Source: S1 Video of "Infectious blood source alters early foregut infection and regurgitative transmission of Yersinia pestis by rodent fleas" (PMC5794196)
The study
The authors feed fleas on blood from different rodents containing Y. pestis, the plague bacterium, and examine the flea digestive tract and transmission over the next 1 to 3 days.

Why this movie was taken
It shows one intact, living rat flea (Xenopsylla cheopis) 24 h after a meal of rat blood with about 8 x 10^8 CFU/ml Y. pestis KIM6+ (pAcGFP1). The flea was chosen because it had been scored for post-infection esophageal reflux (PIER): red blood visible in the esophagus before any second meal. It was immobilised on ice for 5–10 min, placed in PBS under a coverslip, left about 1 min at room temperature, then observed for 3–5 min. A companion movie shows a flea without PIER. The bacteria carry GFP, but the view appears to be ordinary colour light microscopy, with no fluorescent marker visible. Single panel; real time, about 15 s; no printed clock, labels or scale bar. The proventriculus is the valve between esophagus and midgut; neither it nor the midgut is marked in the frames.

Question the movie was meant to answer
What movement, if any, do the proventriculus and the midgut show in such a flea after feeding?

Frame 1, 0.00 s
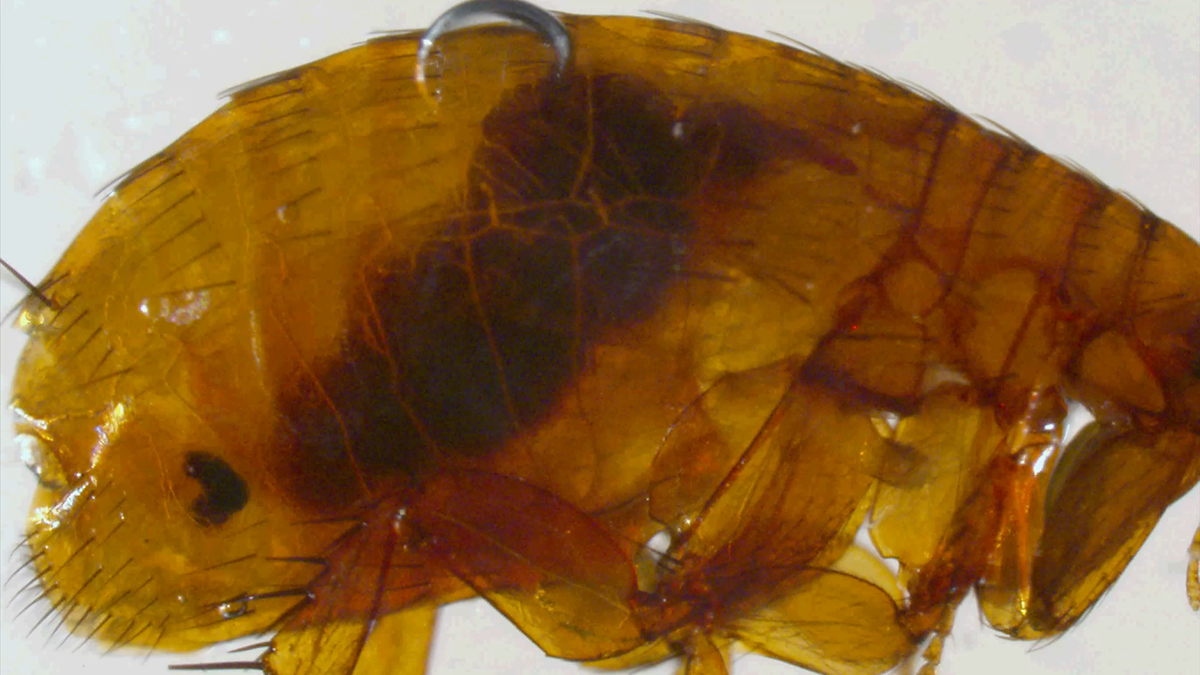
This is a living female rat flea, her sex shown by the dark, curved spermatheca near the rear of the abdomen; the thorax and leg bases lie at the opposite end, with the head out of view. Through her translucent cuticle, the midgut shows as a large dark sac, its colour coming from the blood meal. Branching tracheae, which deliver oxygen to the tissues, cross over it. Ahead of a small notch the gut narrows into a dark forward extension, probably holding the proventriculus and the start of the esophagus. A trachea crosses this tube, and a thin dark streak continues beyond it into the thorax, so the apparent tip is not the tube's end.

In a feeding flea, pumps in the head drive blood through the esophagus and the open proventriculus. This muscular valve, lined with inward-pointing spines, then closes to hold the meal. In other work, rat blood makes some infected fleas reflux a mix of bacterial aggregates and partly digested blood from the proventriculus into the esophagus within 24 h (PMC8547695). The movie asks whether valve and midgut movements could produce such backflow.

At 24 h the midgut still holds much dark material, so the meal is not fully cleared. Dark contents reaching the thorax fit the flea's reflux score, but neither bacteria nor contraction can be judged from one still.

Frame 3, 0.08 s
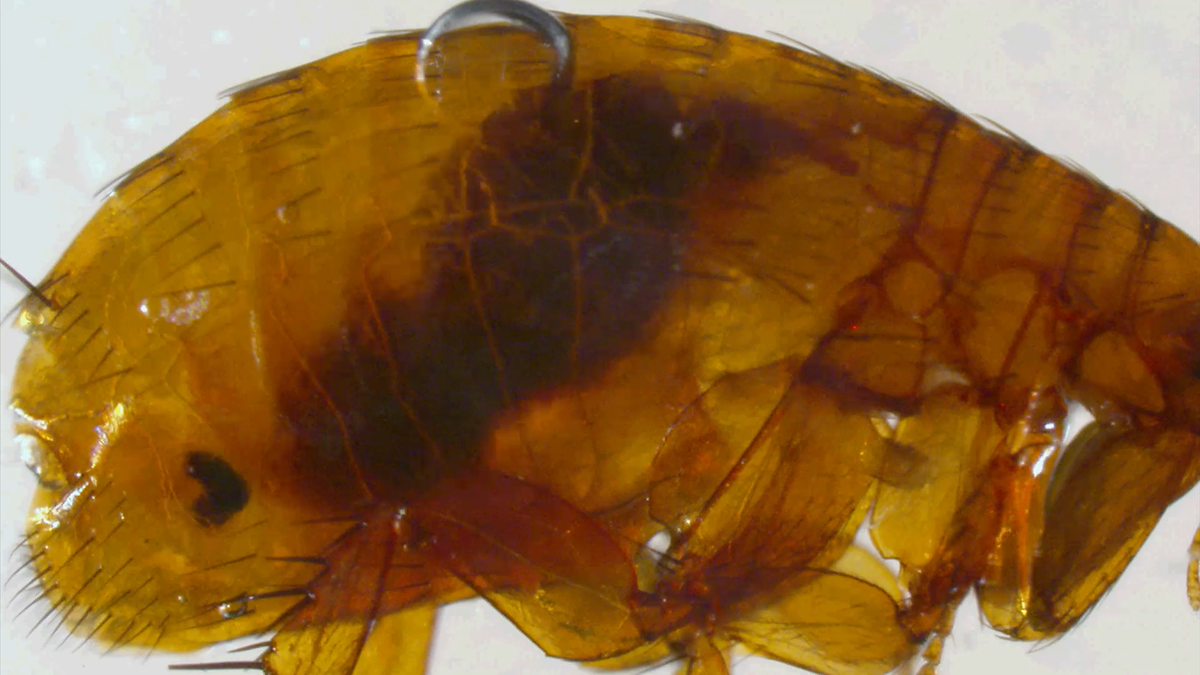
A ring-like constriction now pinches the middle of the midgut, most likely because circular muscle in its wall has tightened there. The ventral margin is drawn in along the middle and rear of the sac, and a dent opposite it interrupts the dorsal margin, so the meal is squeezed at one level from both sides. Just ahead of the dent, the shoulder behind the front lobe is fuller than before. The abdominal outline, spermatheca and legs stay nearly still, which argues against whole-body movement. The overlying tracheae also barely move, so the dark meal is shifting beneath them.

The speed of this change cannot be trusted. The first two frames are identical and are followed by the largest jump of the movie, and a companion recording opens with a similar jump, so a break in the recording is likely. The shape after the jump is informative, but the movement that made it was not filmed.

The forward extension keeps its position. This is evidence of a midgut constriction, but not of valve opening or of contents being driven into the esophagus.

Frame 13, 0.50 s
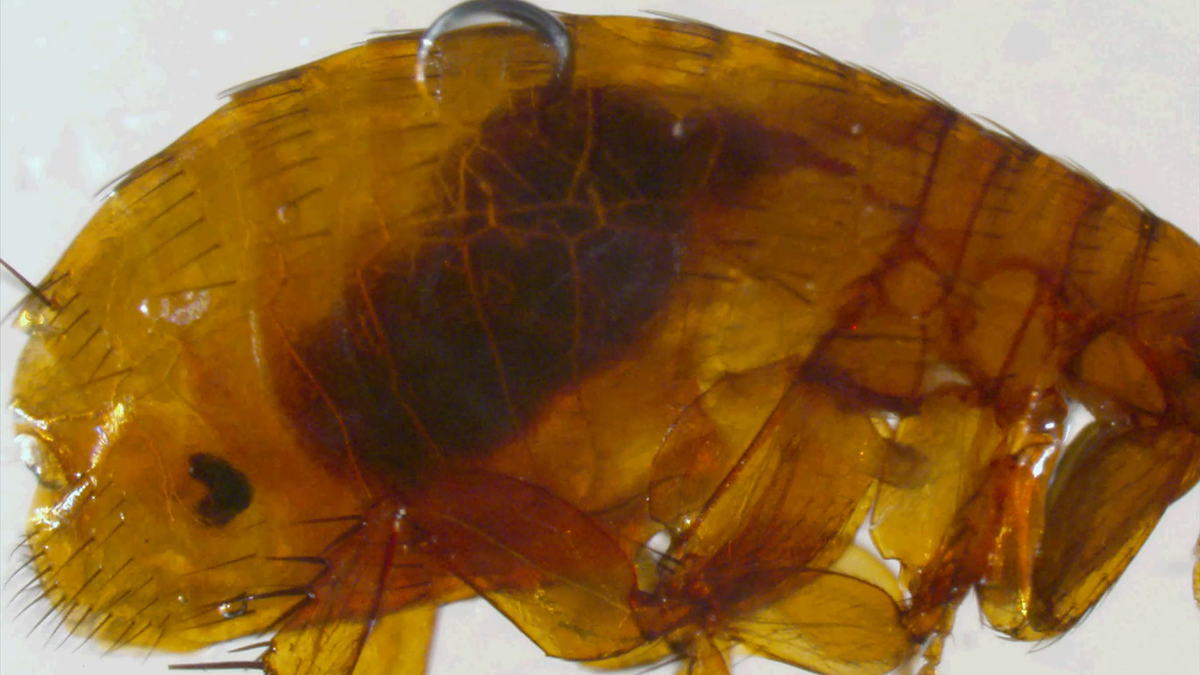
The midgut gathers its meal into the middle as its rear end contracts. The rear end, above the hind leg base, rounds off and lifts from about 0.2 s onward. The mid-sac constriction relaxes at the same time: its dorsal dent slips a little forward and fills into a rounded shoulder, and the ventral margin moves back out. Muscle at the rear end is probably squeezing blood forward into a relaxing segment. These changes run smoothly over many frames, so this is real motility.

The spermatheca shifts slightly toward the midgut as the rear end draws away from it, which suggests it is tugged or simply given room.

The front lobe sinks slightly, so it may also give blood to the middle. At the end of the interval the forward extension begins to swing ventrally, away from the back. The whole tube moves, including its part beyond the crossing trachea, as expected if the gut pulls on it; neither valve beating nor fresh reflux is shown.

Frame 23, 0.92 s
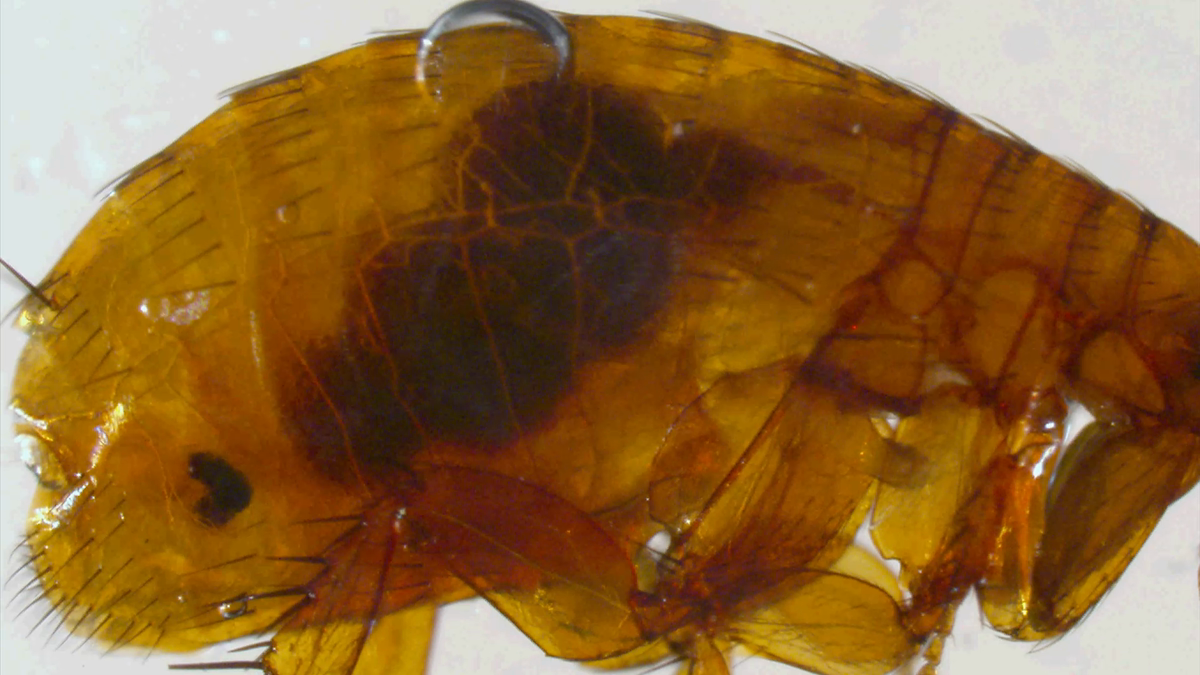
The forward extension now swings ventrally by about its own width, nearly reaching its lowest position by the end of the interval. The movement is largest near the midgut and fades toward the thorax. It coincides with the front lobe rounding up toward the back, so the notch between lobe and extension opens into a deep cleft. The whole front of the gut is therefore shifting, probably because the filling lobe, or longitudinal muscle, pulls the tube over.

The extension now looks like two dark pieces separated by a pale gap. The gap lies along a trachea that does not move, so the tube is continuous and slides behind it; nothing has pinched off or been ejected.

Behind this, the rear end stays contracted, and the meal bulges in the middle and fills the front lobe's dorsal-rear shoulder. Toward the end the ventral margin draws in above the hind leg and a dorsal-rear dent appears, so another constriction is probably forming behind the bulge.

A single slow swing is not valve beating. In a companion flea without reflux, the bulb just ahead of the midgut pulses about twice a second.

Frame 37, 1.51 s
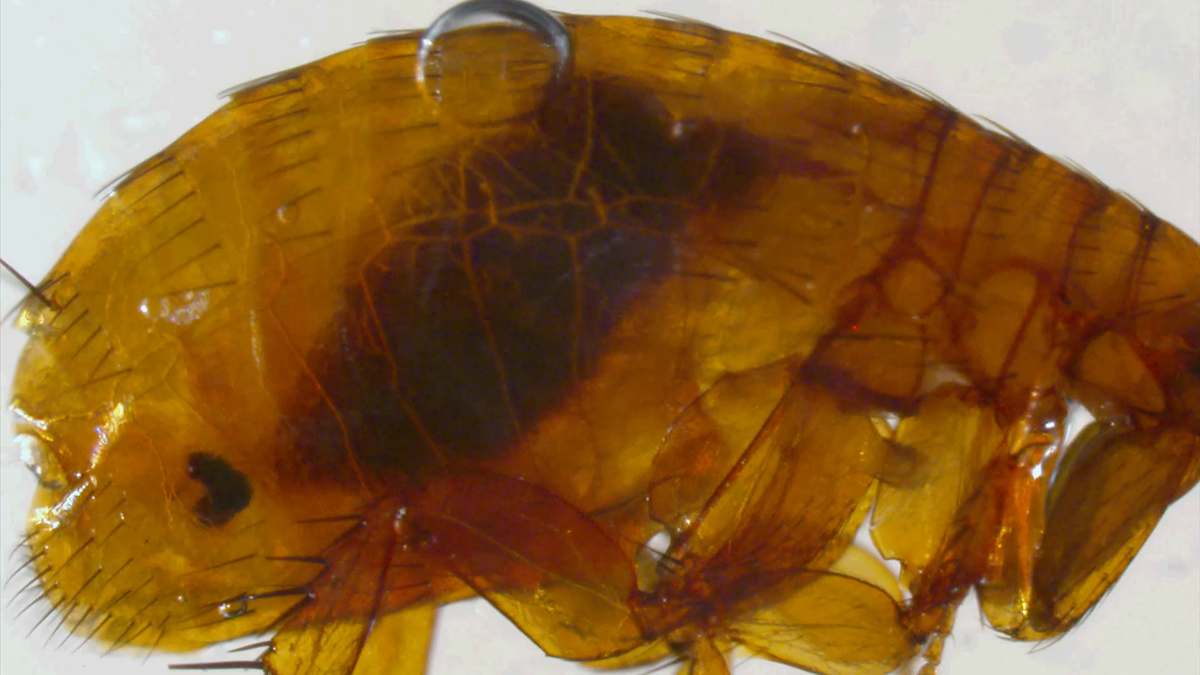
A constriction now travels forward along the front half of the midgut, as in reverse peristalsis. From about 1.1 s a dent moves through the front lobe's dorsal-rear shoulder toward the head, and the facing ventral margin draws in at nearly the same level and time. By 1.5 s only a thin, paler layer of blood remains at the shoulder beneath tracheae that stay nearly in place. A ring of circular muscle contraction, passed from segment to segment at about a third of the sac's length per second, explains this best.

The rear tip spreads backward again after its contraction, so part of the meal also moves rearward.

The base of the forward extension rises and looks broader over the same moments. This is mainly the tube swinging back from its ventral position, so it is weak evidence that blood was pushed into it. A constriction moving toward the valve should raise pressure there, but passage through the valve and beating of the valve itself remain unshown.

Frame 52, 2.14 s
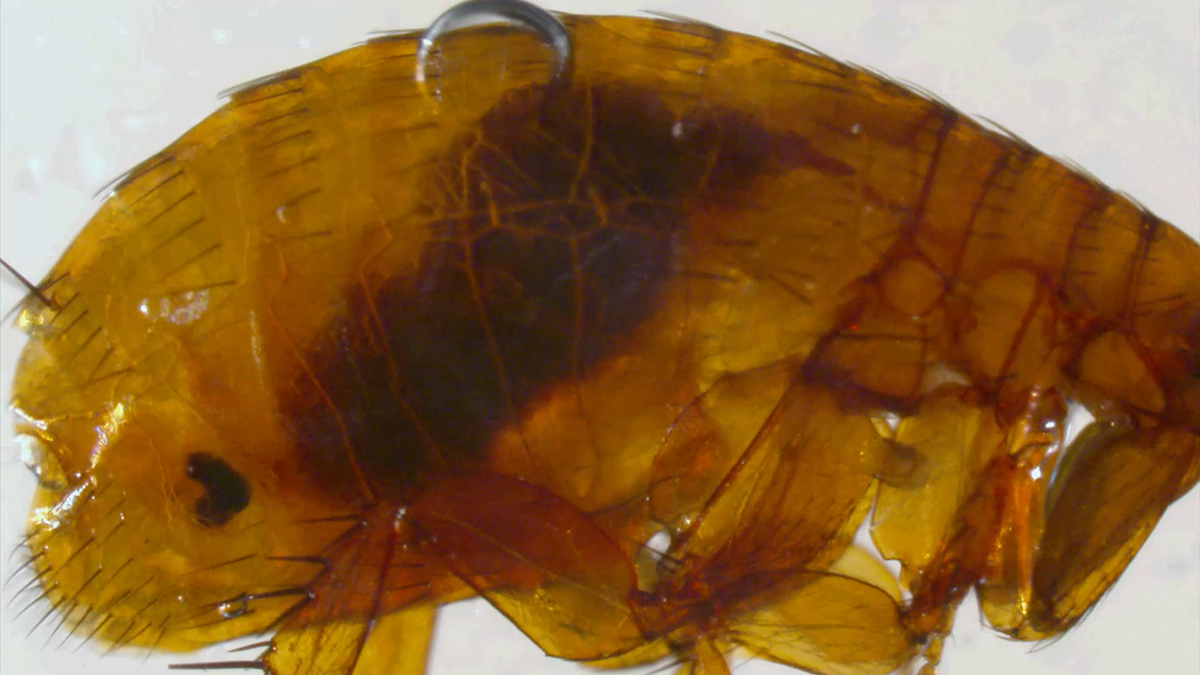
The first travelling constriction runs out at the front of the midgut by about 1.9 s, and a second one tightens in the middle of the sac. Behind the first, the front lobe's dorsal-rear shoulder refills and darkens beneath nearly stationary tracheae, forming a dome by about 1.84 s. From about 1.6 s the ventral margin above the hind leg draws in sharply, and a dorsal dent follows at the same level, leaving an oblique waist between the front and rear halves. Circular muscle has probably begun a new ring there, pressing blood into the relaxed shoulder ahead of it.

Because the shoulder fills as soon as the first ring passes, the ring cannot have sealed the gut; some blood escapes back or is replaced from the rear.

The forward extension finishes most of its swing back toward the dorsal side, and its dark line again ends visually at the crossing trachea, with the thin streak beyond. Its base looks fuller, but the return of the tube accounts for much of that. Neither valve beating nor fresh reflux is shown.

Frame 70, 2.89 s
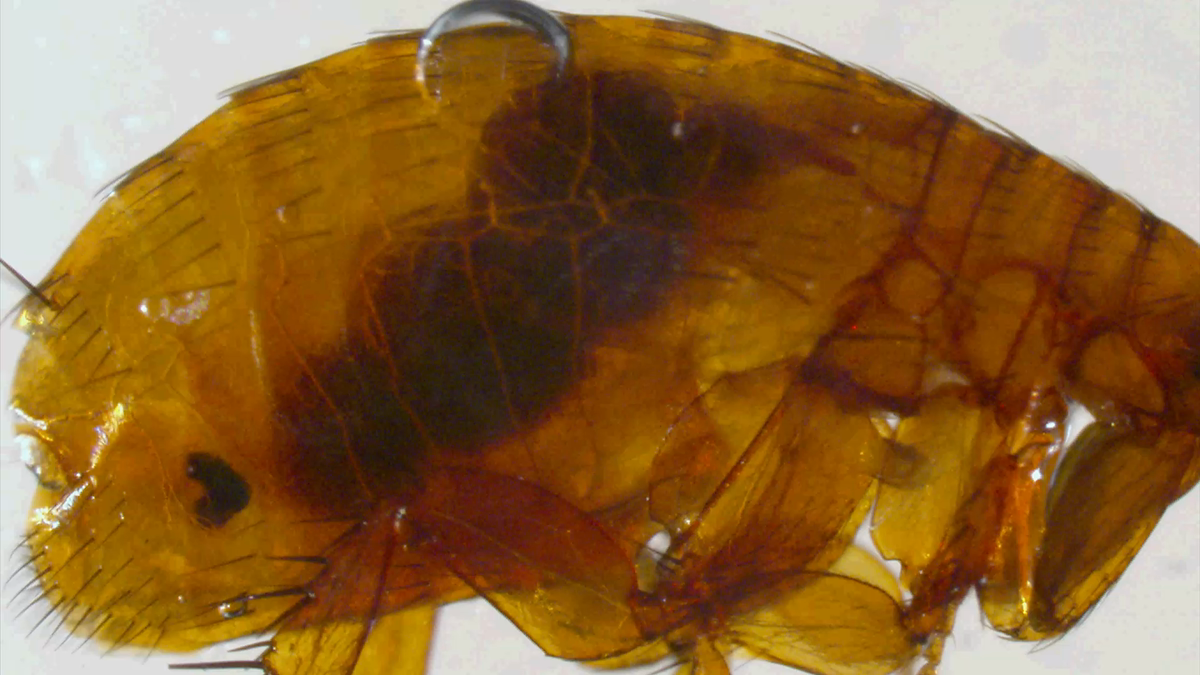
The mid-sac constriction now splits and spreads both ways. From about 2.3 s one dorsal dent moves rearward while the ventral indentation slides back toward the hind leg base, pushing a bulge ahead of it into the rear end. By about 2.7 s a second constriction narrows the front lobe's dorsal-rear shoulder and the ventral wall opposite. Between the two, the middle segment relaxes and swells. The sac ends as a compact front lobe, a swollen middle and a rear lobe set off by a smaller dent.

Neighbouring rings of circular muscle are probably contracting in succession in both directions from one starting level. The same meal is therefore being driven forward and backward at once, which mixes it.

The forward extension now lies in its dorsal position. Its base rises a little and looks fuller as the forward constriction approaches, which would fit slight filling from the lobe. Its line beyond the crossing trachea does not visibly lengthen or pulse, so valve beating and fresh reflux remain undemonstrated.

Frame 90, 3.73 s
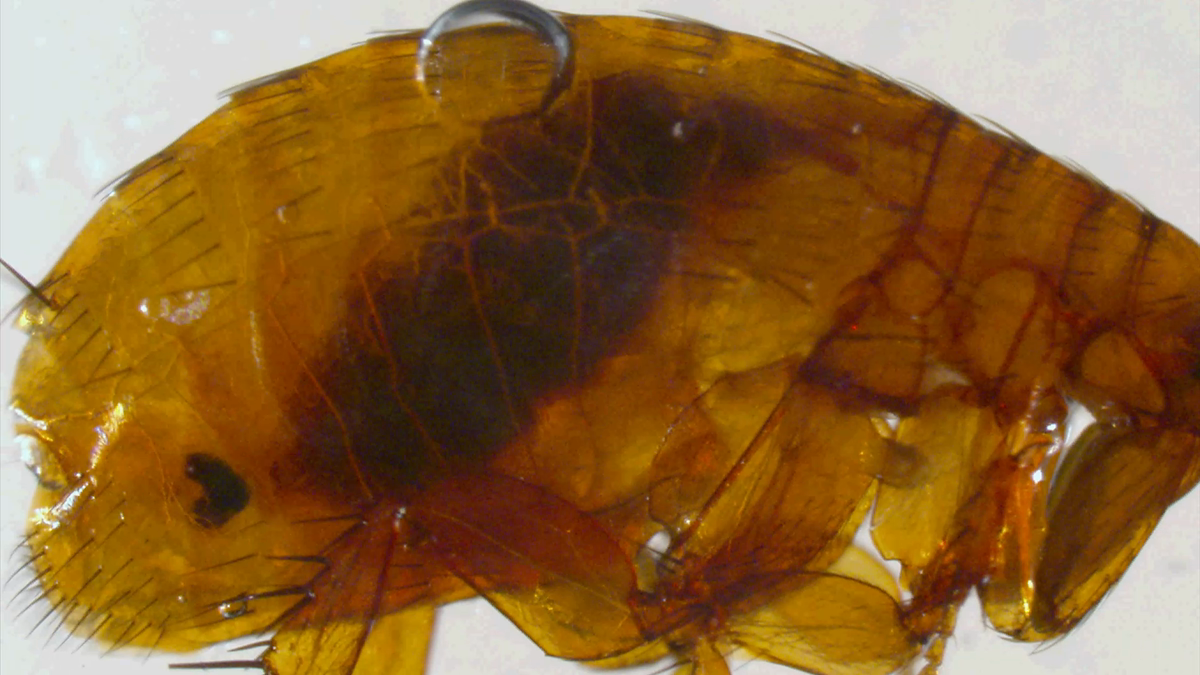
The midgut carries its second constriction forward through the front lobe. The dorsal dent moves from the shoulder at about 2.9 s nearly to the front of the lobe by 3.7 s, and the ventral indentation keeps pace. Blood fills in behind it, spreading back under tracheal branches that had lain over clear tissue. The two margins narrowing together as they advance makes a travelling ring of circular muscle, as in reverse peristalsis, the likeliest cause. It repeats the forward wave seen about 1.7 s earlier.

The rearward branch travels on too: its shallow dorsal dent reaches the rear end by about 3.65 s, and the rear lobe stays rounded ahead of it. At the very end the ventral wall draws in again at mid-sac, probably starting a third ring.

The base of the forward extension swells dorsally and darkens as the forward wave closes on it, so the wave probably presses some blood toward the valve. The tube shows no repeated pulsing, and passage of blood into the esophagus is not shown.

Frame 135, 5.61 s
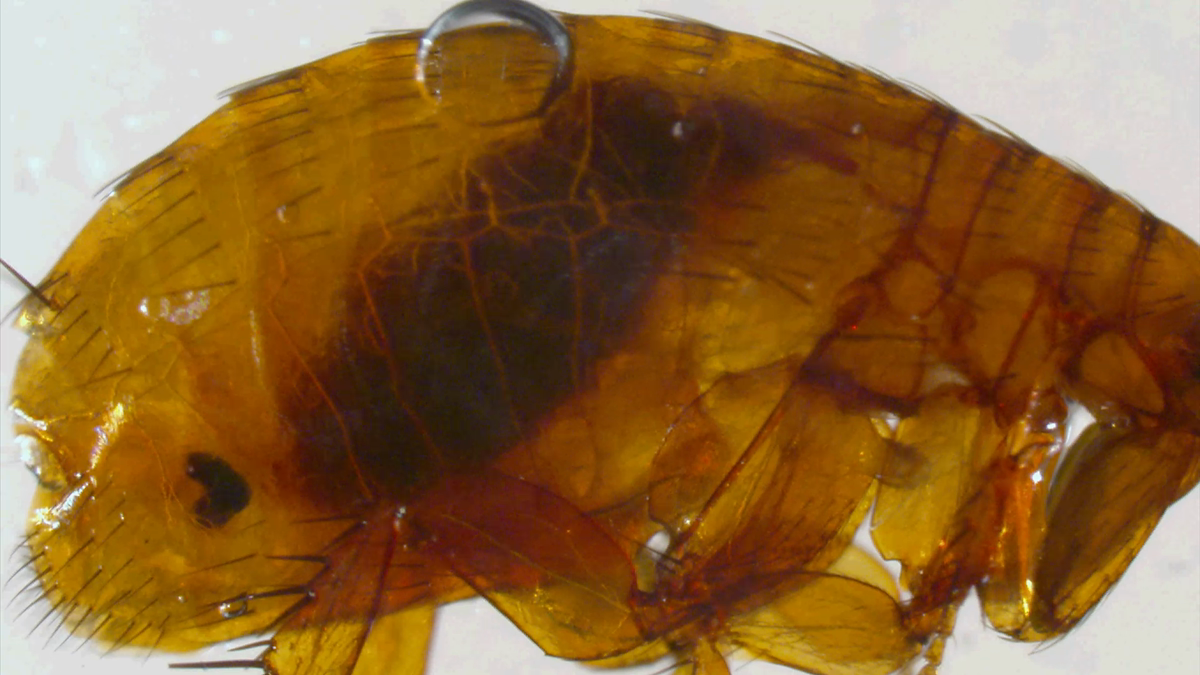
The midgut sends a third constriction forward. The ring is tightest at mid-sac at about 3.9 s, reaches the shoulder behind the front lobe at about 4.8 s and is well into the lobe by 5.6 s, with dorsal and ventral margins drawing in together. The shoulder first refills, from about 3.3 to 4.3 s, stands out as a dome ahead of the ring, then empties as the ring passes. Circular muscle is probably contracting in sequence toward the head, at roughly a quarter to a third of the sac's length per second.

The meal still returns behind each ring, because the middle fills again and the ventral wall smooths out. Successive rings passed the shoulder at about 1.2, 2.85 and 4.8 s, so forward waves are recurring about every two seconds. No clear rearward branch accompanies this one.

The base of the forward extension is fullest at about 5.0 to 5.6 s, while the ring squeezes the lobe behind it. Repeated pressure could help suspend bacteria and press blood against the presumed valve, yet neither valve beating nor fresh reflux is resolved.

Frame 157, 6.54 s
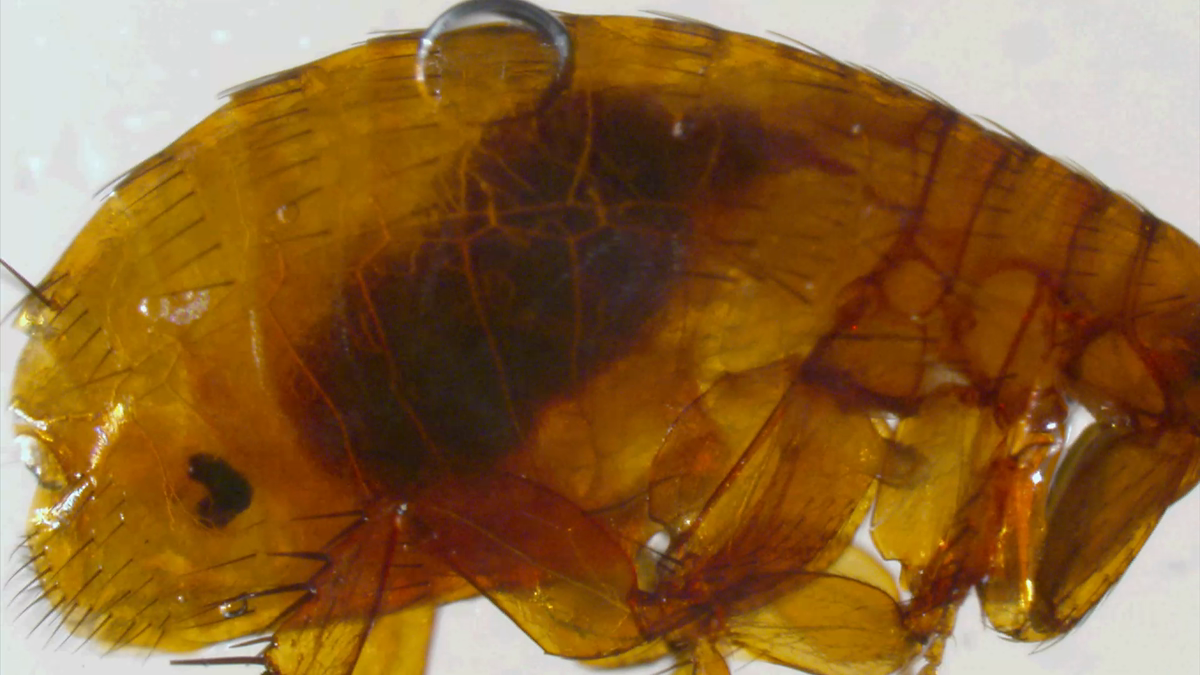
The third forward constriction ends at the front of the midgut by about 6.0 s, flattening the top of the front lobe, and the sac then changes its activity. From about 6.2 s the middle narrows, first dorsally and then along the ventral wall above the hind leg, as if a fourth ring were starting. Almost at once the rear end also draws in and rounds off. Blood is therefore squeezed between the two into the segment just ahead of the rear end, which bulges dorsally, while more spreads forward under the shoulder's nearly stationary tracheae.

The spermatheca shifts slightly toward the midgut as the rear end withdraws, as it did when that end first contracted. Tugging between neighbouring organs, or room left by the gut, could explain both.

The base of the forward extension stays full until the ring fades, then starts to settle ventrally at the end of the interval. The dark tube keeps its continuity beyond the crossing trachea. Neither valve beating nor fresh reflux is shown.

